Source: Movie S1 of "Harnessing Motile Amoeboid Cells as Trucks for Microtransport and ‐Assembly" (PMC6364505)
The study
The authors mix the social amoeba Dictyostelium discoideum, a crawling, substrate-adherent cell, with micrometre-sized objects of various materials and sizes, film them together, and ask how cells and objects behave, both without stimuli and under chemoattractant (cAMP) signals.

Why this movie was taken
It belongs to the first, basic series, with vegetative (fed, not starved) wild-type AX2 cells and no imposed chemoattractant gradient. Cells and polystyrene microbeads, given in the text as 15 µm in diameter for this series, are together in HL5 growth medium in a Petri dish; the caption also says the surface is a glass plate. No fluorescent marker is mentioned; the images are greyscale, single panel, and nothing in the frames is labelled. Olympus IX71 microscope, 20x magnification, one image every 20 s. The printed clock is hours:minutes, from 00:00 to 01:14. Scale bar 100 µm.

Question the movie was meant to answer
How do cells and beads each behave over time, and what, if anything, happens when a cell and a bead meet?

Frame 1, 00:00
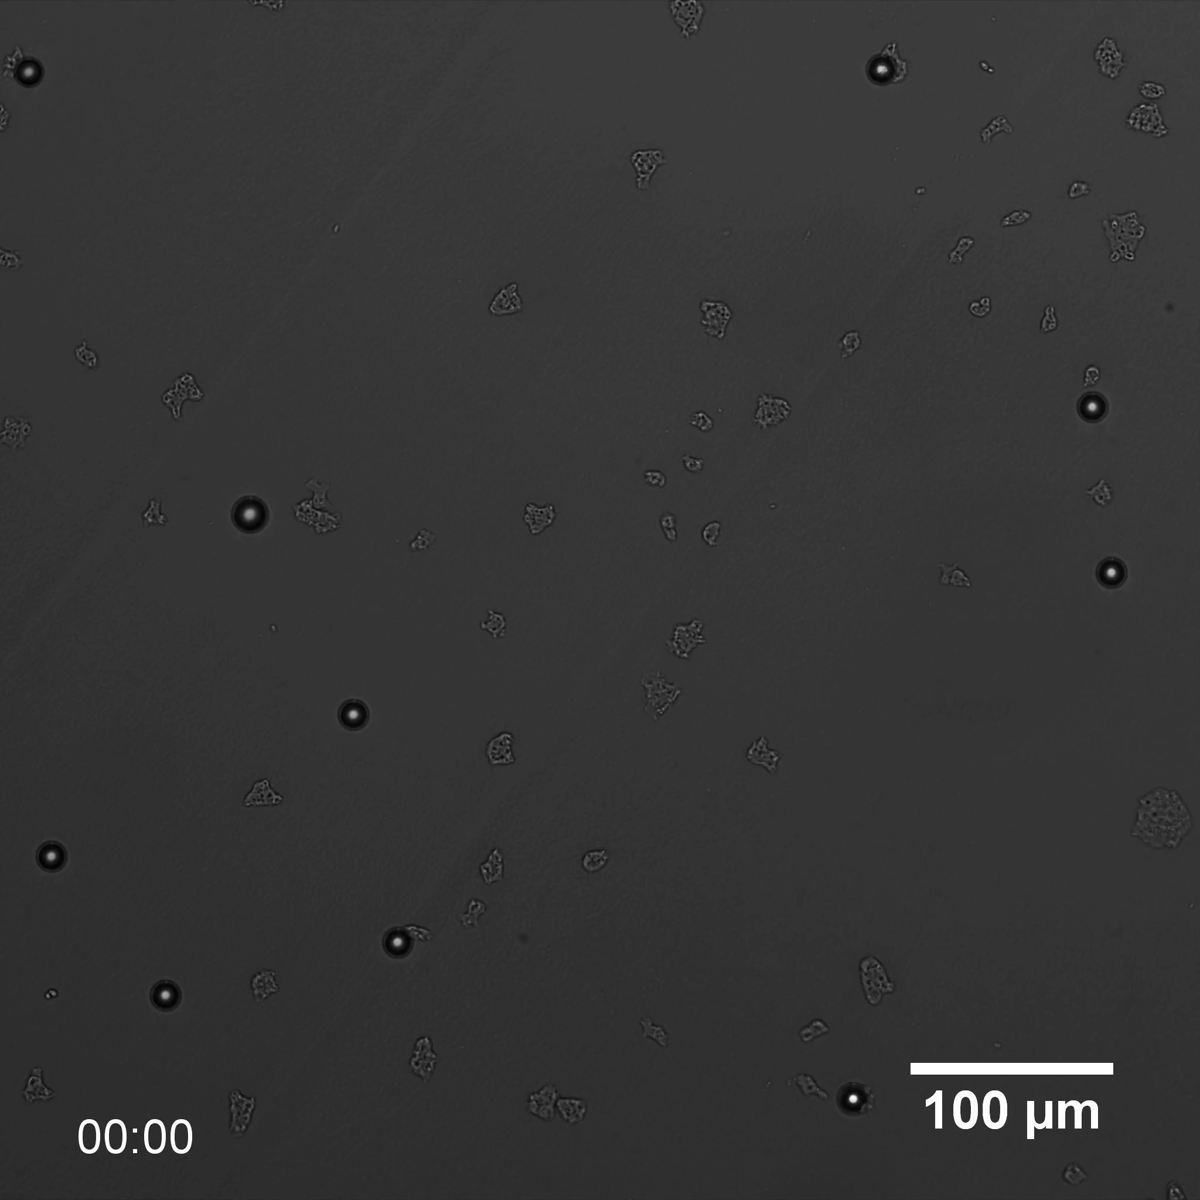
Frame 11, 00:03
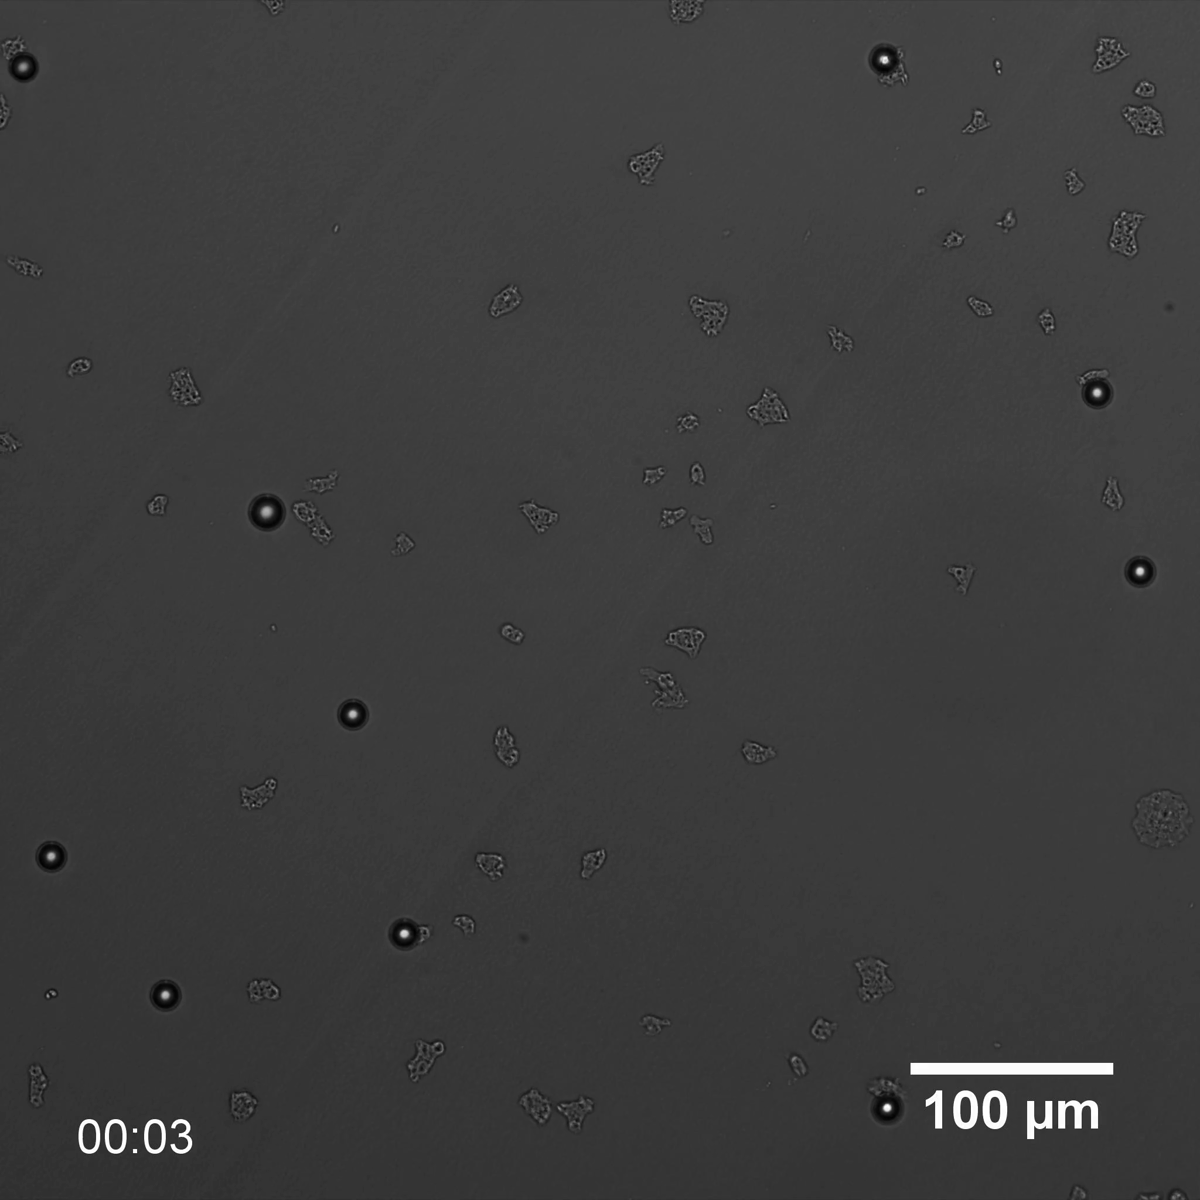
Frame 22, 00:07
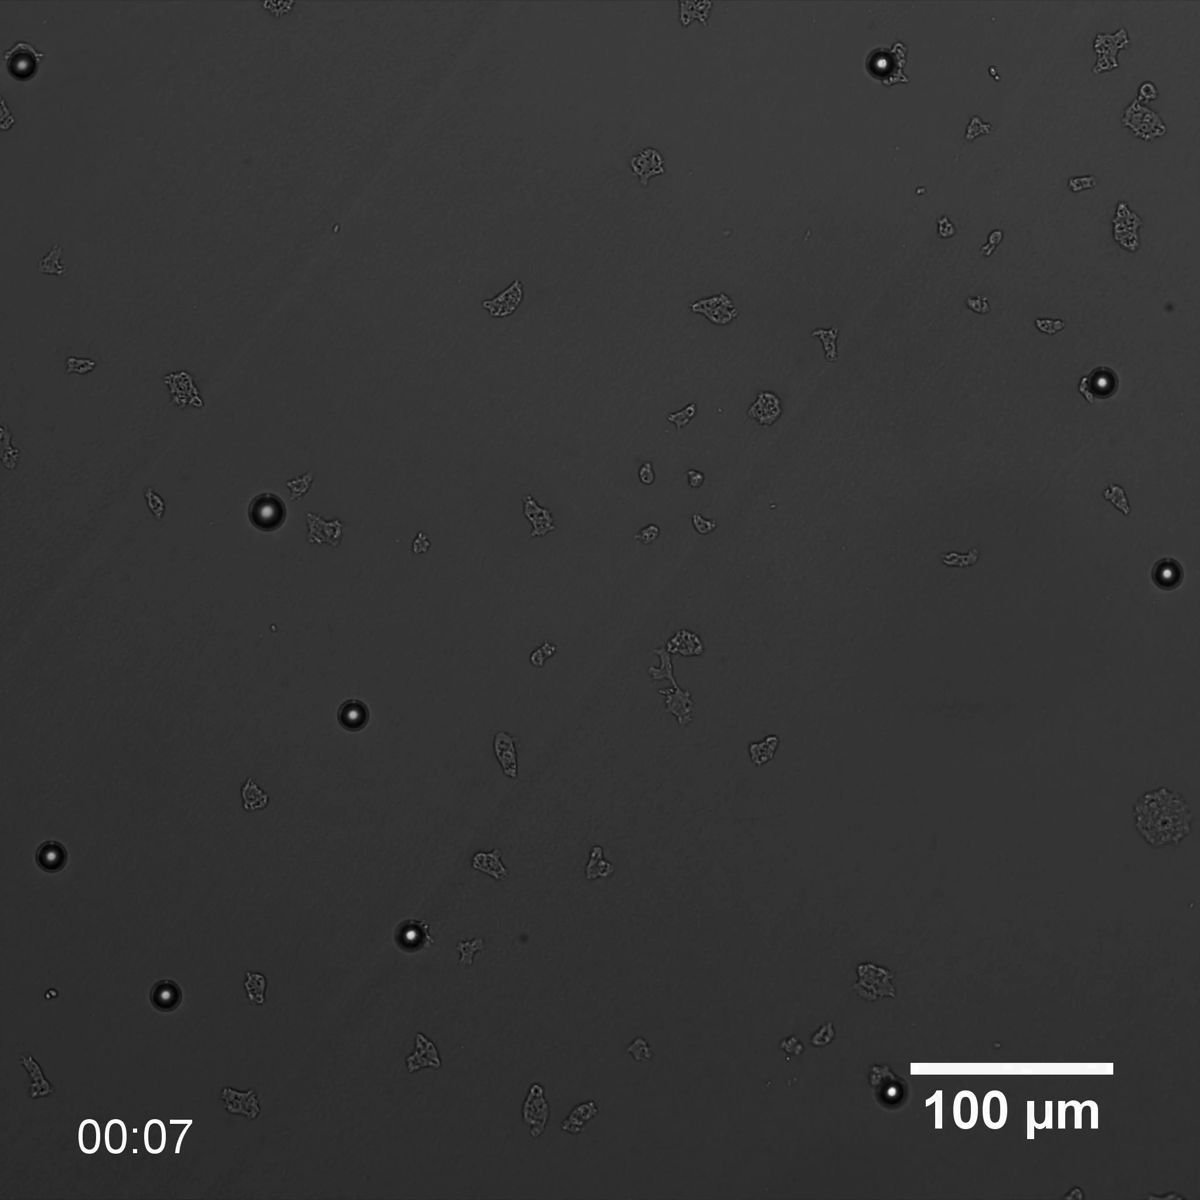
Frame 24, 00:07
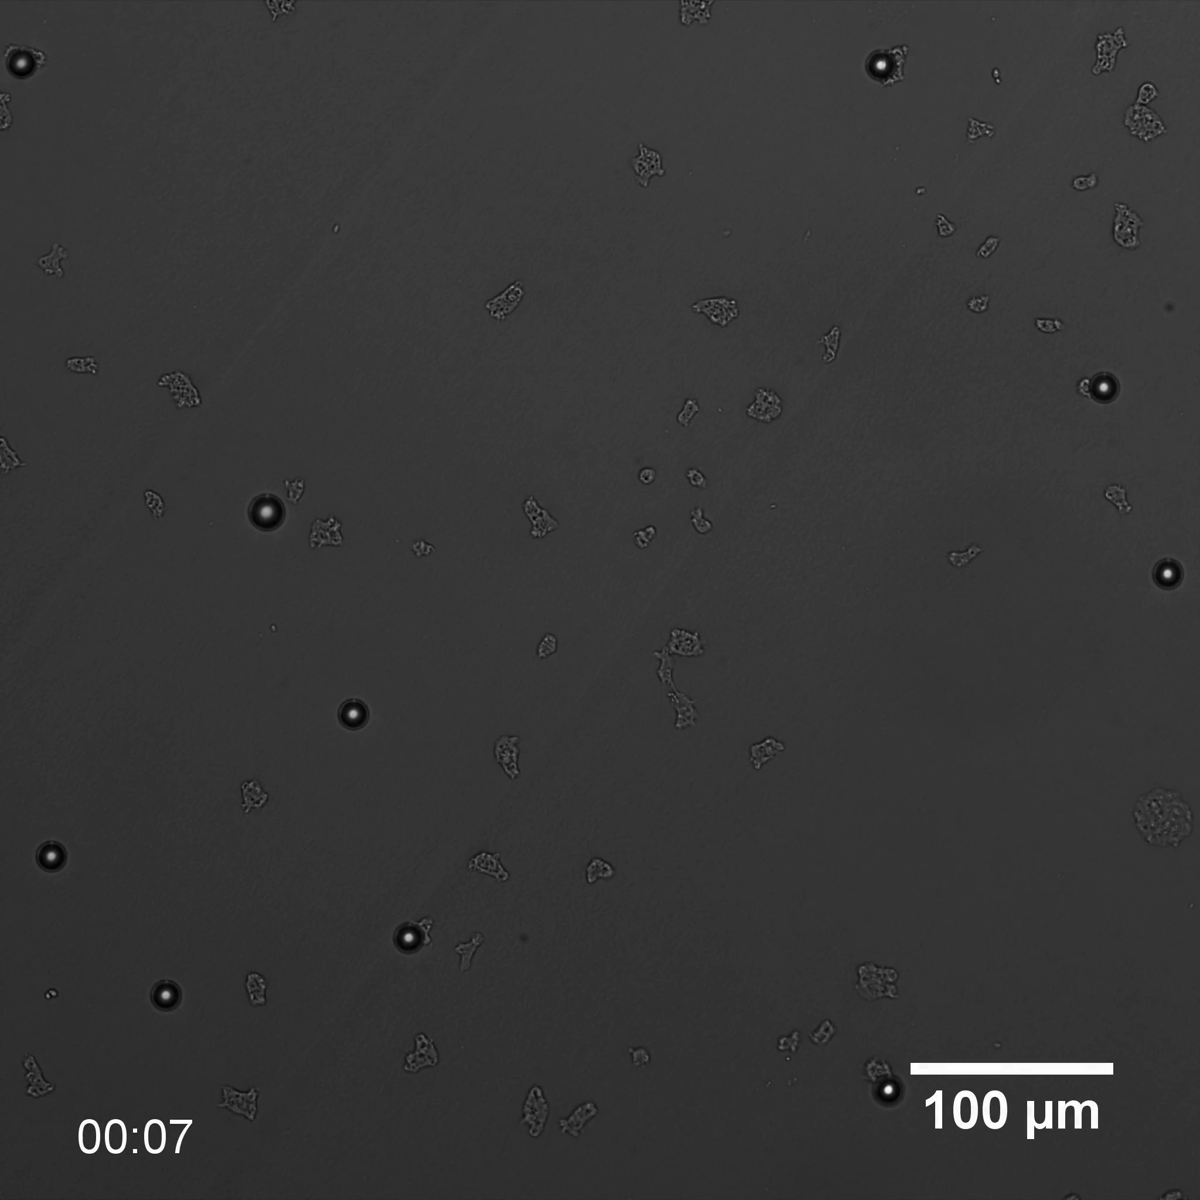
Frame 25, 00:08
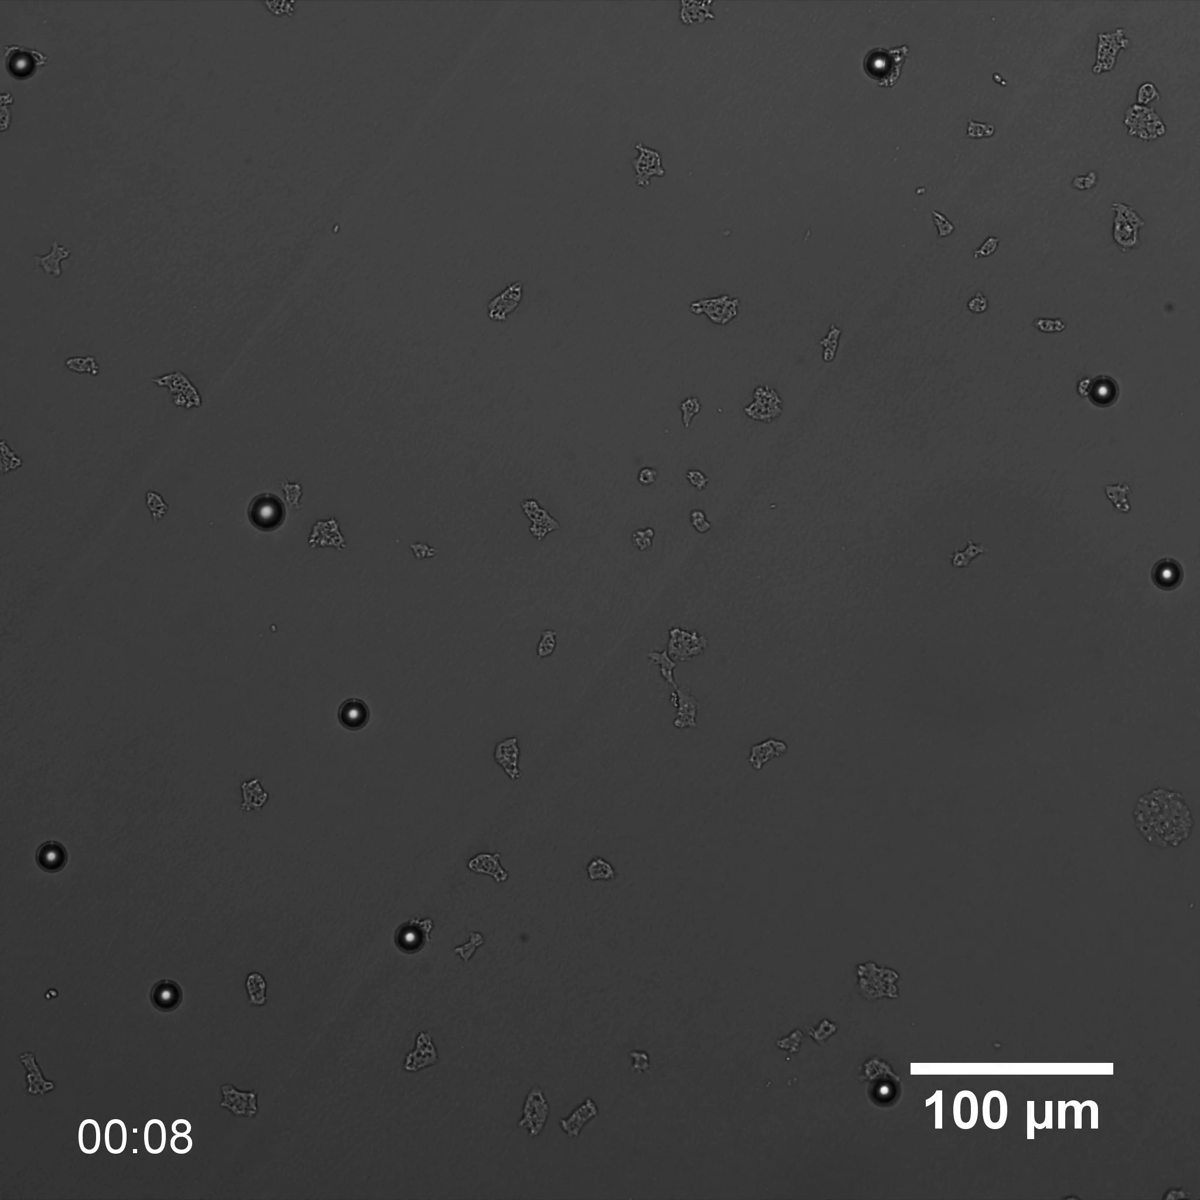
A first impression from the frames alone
The amoeba seems to travel farther and straighter while loaded than before or after, suggesting that cargo contact polarises it. Rough positions from the close-ups: the small cell makes about 15 µm net in the 9 min before contact, about 50 µm net in the 18 min with the bead, and about 28 µm net in the 40 min after losing its main hold. Nearby free cells are slow: one small cell ends about 10 µm from its start after 74 min, and the large cell above the bead is within a few µm of its start for 25 min. A load would be expected to slow a cell. Inference: asymmetric contact with a curved bead may fix a front or rear, or confinement beneath it may suppress competing pseudopods. This is one cell, hidden for much of the time.

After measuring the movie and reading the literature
One amoeba moved more while carrying a bead
One amoeba (1 of 1 cell seen before, during and after carrying) travelled about 50 micrometres in 19 minutes with a plastic bead, more than before or after, but free cells sometimes do the same and nothing shows that the bead gave it a front or rear.

What would be needed to show that a bead polarises an amoeba, namely many cells followed across contact and a polarity marker, is missing from this unlabelled movie. What can be tested is whether one cell's run was unusual.

The run is real, in 1 of 1 cell seen before, during and after carrying. A small vegetative Dictyostelium cell meets the largest bead at about frame 26, disappears beneath it, and emerges at frames 79-84. No other cell is seen going under. It moved 13 µm net in the 9 min before; the bead moved 54 µm in 18.7 loaded minutes; the cell then moved 28.5 µm in about 35 min. In equal 9-min windows the loaded run is straighter (0.61-0.79) than two of three later windows (0.24-0.26; the third is 0.71). Against the single earlier window (0.53) the difference is too small to claim.

The comparison with slow neighbours was selective. Four of 66 free tracks contain an equally long run (5 of 298 windows), and 4 of 29 free cells show a similar rise and fall (6 of 188 windows). None of five other mobile beads in the movie matches the run; their pooled median, 11 µm, lies between all free cells (9.7) and small ones (13.7). In Movie S3, one cell made about 21 µm per comparable interval before contact and its bead a median of 18 µm after. The paper's Figure 1C shows 62 carried beads slower on average than 313 free cells.

Some measurements go the other way. Four of the five other beads have a short-step speed above the free-cell median, although bead wobble can add to this. The second, large carrier of the test bead was still for 28 min and then moved about 27 µm in 35 min with it; its outline is partly masked, and 3 of 11 equally quiet free cells became mobile without a bead. A true load effect therefore stays possible, at about one in four.

Polarisation is not shown. Visible cell material changes side around the bead, and for most of the loaded run the cell cannot be placed at all.

A caution: two beads with no visible cell drift rightwards, 203 and 28 µm, contrary to the statement that untouched beads stay still. The loaded run goes leftwards, so drift does not explain it.

The likeliest account is an ordinary mobile bout in a variable population. A later paper from this laboratory, recalled but not retrieved, may report enhanced motion at some cargo sizes, so even a true effect would probably not be new.

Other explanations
1) Loading truly raises motility (about 25%). FOR: timing; 2 of 2 carriers of this one bead moved more after contact. The second, a large cell, moved 2.1 µm net in 27.7 min before and 27 µm in the next 35 min, and the bead under it made a median 16.4 µm per 18.7 min against 6.9 for large free cells. AGAINST: its outline and centroid are biased by bead masking; 3 of 11 equally quiet free cells (7 of 58 windows) also became mobile with no bead; S3 0 of 1.
2) The bead is carried by liquid drift (under 5% as main cause). FOR: beads with no visible cell drift here. One glides 203 µm in 40 min at about 5 µm/min, path/net nearly 1; one moves 28 µm in about 7 min then sticks; the test bead itself shifted about 8 µm to the right before contact. AGAINST: all three go right; the loaded run is mainly leftward, and the cell comes out at its far end.
3) A different cell came out (under 5%): none seen entering.
4) Slowing afterwards through ageing, light or the neighbouring large cell: not testable with one cell.

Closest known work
PMC6364505 (source, opened): nearest opened paper. Same cells and bead transport, same loaded-versus-free question, answered as a decrease on average; it lacks a within-cell comparison and persistence, so what is left as new is only one cell's (n=1) before/during/after contrast. PMC9197732 (opened by keywords only): no cargo-motility passage returned. PMC7213982 (abstract opening only): contact following of locomotion in Dictyostelium; contact organises movement, but between cells. Lead from memory only, not retrieved or opened: Lepro et al. 2022, 'Optimal cargo size for active diffusion of biohybrid microcarriers', same laboratory, which I recall reporting a cargo size at which loaded cells move more than unloaded ones. Checks did not find it.

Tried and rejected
First bead threshold failed in later, darker frames; replaced by a median-normalised one. Stage drift: rejected by stuck beads. Flow as cause of the loaded run: rejected by direction. Rim-signal polarity test: reads 0.10-0.20 when the cell is clearly visible, but the no-cell control reaches 0.10 on the right, where a neighbour lies close, so it cannot place a hidden cell. Colour extraction of traces in S3 found nothing; cell positions were read by hand and the bead by template. S2: median bead displacement 0.5 µm in 90 min, but 10.1% of nearest matches exceed 10 µm; these were not checked and may be unmatched detections, as the sheets look unchanged. Free-cell tracks were not checked one by one for identity swaps, so the largest free runs may include errors. Not run, call budget spent: path speed separated from wobble, and close-ups of four of the five other mobile beads.

